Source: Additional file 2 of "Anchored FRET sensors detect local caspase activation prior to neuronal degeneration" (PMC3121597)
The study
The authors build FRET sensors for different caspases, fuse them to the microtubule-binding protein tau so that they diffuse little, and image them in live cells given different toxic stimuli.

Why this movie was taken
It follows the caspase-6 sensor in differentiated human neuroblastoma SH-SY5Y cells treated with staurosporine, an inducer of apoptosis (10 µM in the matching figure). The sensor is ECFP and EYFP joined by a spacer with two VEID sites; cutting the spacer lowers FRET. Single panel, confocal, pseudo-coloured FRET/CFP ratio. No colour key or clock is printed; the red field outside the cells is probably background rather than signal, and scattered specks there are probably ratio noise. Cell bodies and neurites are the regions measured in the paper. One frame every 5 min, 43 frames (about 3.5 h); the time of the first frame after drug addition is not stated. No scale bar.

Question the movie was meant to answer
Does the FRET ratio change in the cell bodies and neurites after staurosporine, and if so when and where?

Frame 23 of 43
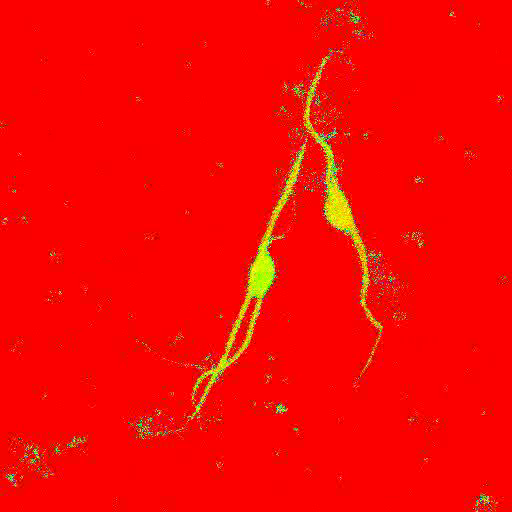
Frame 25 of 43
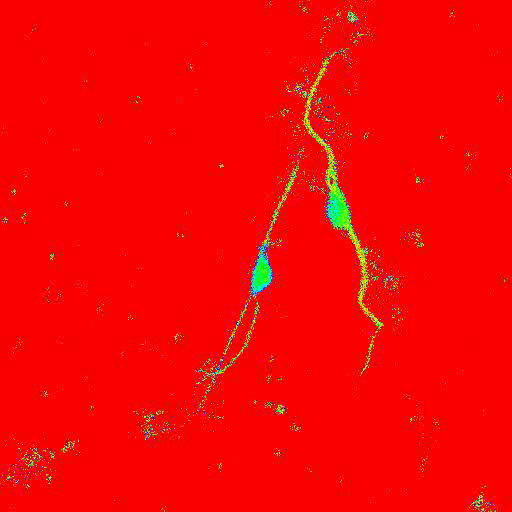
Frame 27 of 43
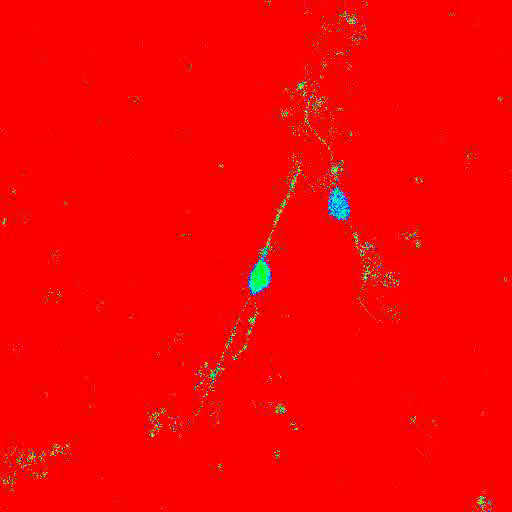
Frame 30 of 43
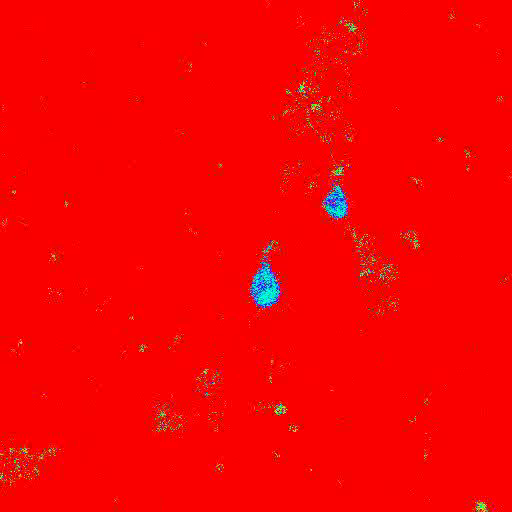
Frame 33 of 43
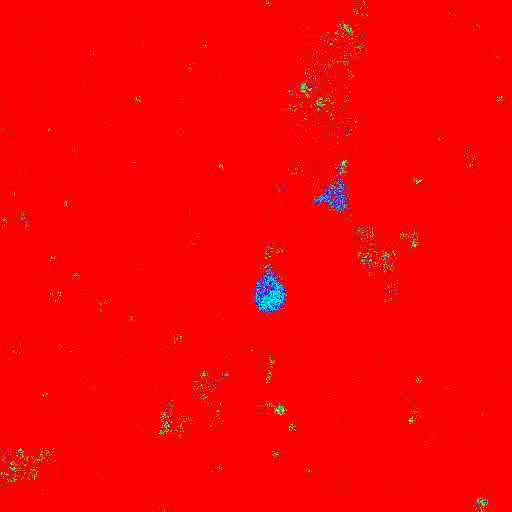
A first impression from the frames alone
Higher-ratio core inside a lower-ratio rim during the plateau, lost at the second step. In frames 25-27 the shrunken soma has a distinct less-shifted core and a more-shifted rim and upper pole. By frame 28 the core contrast is largely gone, as the body enlarges and the second ratio drop begins. The notes call this a plateau of the whole soma. One guess is that a protected compartment, such as the perinuclear microtubule mass or the nucleus, holds uncut sensor until a barrier fails. Edge pixels are noisy throughout, so part of the rim may be weak signal.

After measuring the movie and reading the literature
Dying cell briefly shows a higher-FRET core
In 1 of 2 dying nerve-like cells in one movie, the middle of the shrunken cell body shows a higher FRET ratio than its surroundings for four frames and then falls to match them, but an ordinary edge-and-thickness effect fits this pattern about as well as a biological one.

First, what could not be shown. The movie contains only ratio colours, so the decisive tests, intensity matching and background correction, cannot be run. A simple edge-and-thickness model reproduces the pattern about as well as a true core. And only 1 of 2 cells shows it clearly.

When the caspase-6 sensor reports cutting in the left cell, the cell body shrinks and its ratio drops at frame 24. The first reader saw a higher-ratio core inside a lower-ratio rim in frames 25-27, lost at frame 28. As a displayed pattern this holds. Pixels 4-5 deep differ from pixels 7-9 deep by 24-30 hue units in frames 24-27, against -4 to +1 in frames 21-23 and +4 at frame 28. It survives other masks and larger bootstrap blocks and appears on all four sides. It starts one frame earlier than reported. At frame 28 the core moves from 132 to 163 while the shell moves only from 157 to 167. A small gradient of about 10 returns in frames 30-31.

The blue outer rim is not special: the outer three pixels show it after collapse in both cells, as expected of a known ratio-imaging artefact. Whether the deeper gradient is also such an effect is open. The model needs its edge strength to rise about tenfold at collapse and then fall while the cell fades, which is awkward but not impossible.

The cause is untested. The nucleus is an unlikely store of uncut sensor, since the group later found this sensor undetectable in nuclei. A central microtubule pool remains possible. I slightly prefer redistribution: cutting leaves EYFP-tau on microtubules and frees ECFP, as the authors show in other cells, so the ratio also reflects where the pieces lie. Against this, the group's 2016 paper describes the centre falling early, and the right cell here has a lower-ratio centre in frames 29-30.

Fig. 4A of the source shows the green core without comment; its graph averages the soma and stops before the second drop. Fig. S1 shows inhibitor-sensitive cutting but nothing spatial. By eye, panel times suggest a plateau of about 40 min.

What remains is a modest example of uneven FRET loss with a sensor already known for it, in one cell. Separate CFP and YFP stacks would decide it.

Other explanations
1) Edge, thickness and weak-signal artefact for the whole pattern (about 38%; raised after). FOR: dome model predicts 24-28 against observed 24-30; shell and rim shift occur after collapse in both cells; documented type of artefact (PMC8418531); printed Methods mention no background correction. AGAINST: the fitted edge strength must jump from 11 (frame 22) to 119-132 (24-27), then fall to 63 and 36 (28, 29), whereas a dimming cell should keep or increase it; right soma of similar size is flatter (84, 57, 39 in 26-28); thin neurites before the drop show no blue shift. Not decisive: brightness and thickness were not measurable.
2) Protected pool of uncut sensor on central microtubules (about 15%). FOR: the second drop is mainly the core meeting the shell; fragmentation of this sensor varies by region. AGAINST: core ratio is already well below the starting value; no marker or barrier; right cell does not repeat it.
3) Nucleus as store of uncut sensor (about 2%). AGAINST: tau-anchored sensor undetectable in neuroblastoma nuclei.
4) Focus or projection change alone (about 5%): area changes at 24 and 28; not testable without stacks.

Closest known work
Nearest: PMC4883394 (opened): same group, same tau-anchored VEID sensor, staurosporine; adjacent regions lose FRET at different rates, highest-FRET pixels decline more slowly, no nuclear signal, early central decline attributed to freed ECFP. Left as new: only a transient higher-ratio centre during a plateau in 1 of 2 cells, possibly an edge effect; differs in cell line and in direction (centre high, not low).
PMC8418531 (opened): edge-gradient artefacts in ratio imaging; may explain the outer rim and possibly all of it.
PMC5713361 (passages opened): review of apoptotic microtubules; cites Oropesa-Avila 2013, whose title reports an active-caspase-free cortex, opposite geometry; that paper was not found and not read.
PMC4848850 (passages opened): caspase-3 FRET probe by compartment; high nuclear activity; soluble probe, no core/rim transition.
PMC3121597 (opened): source.

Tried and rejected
Rim as specific: rejected, outer 3 px recur in 2 of 2 cells after collapse. Core before the drop: rejected (frames 21-23 flat). Mask choice, block size and one-sided channel shift as the cause: rejected. Edge/thickness model: NOT rejected, fits about as well. Nucleus as reservoir: contradicted by published nuclear exclusion. Repeat in right cell: failed, then reversed. Cannot be run: intensity matching, background correction, nuclear dye, stacks. Neurites as thin-signal control are only valid before the drop; after it they are too sparse and noisy. Literature searches found no report of this core.

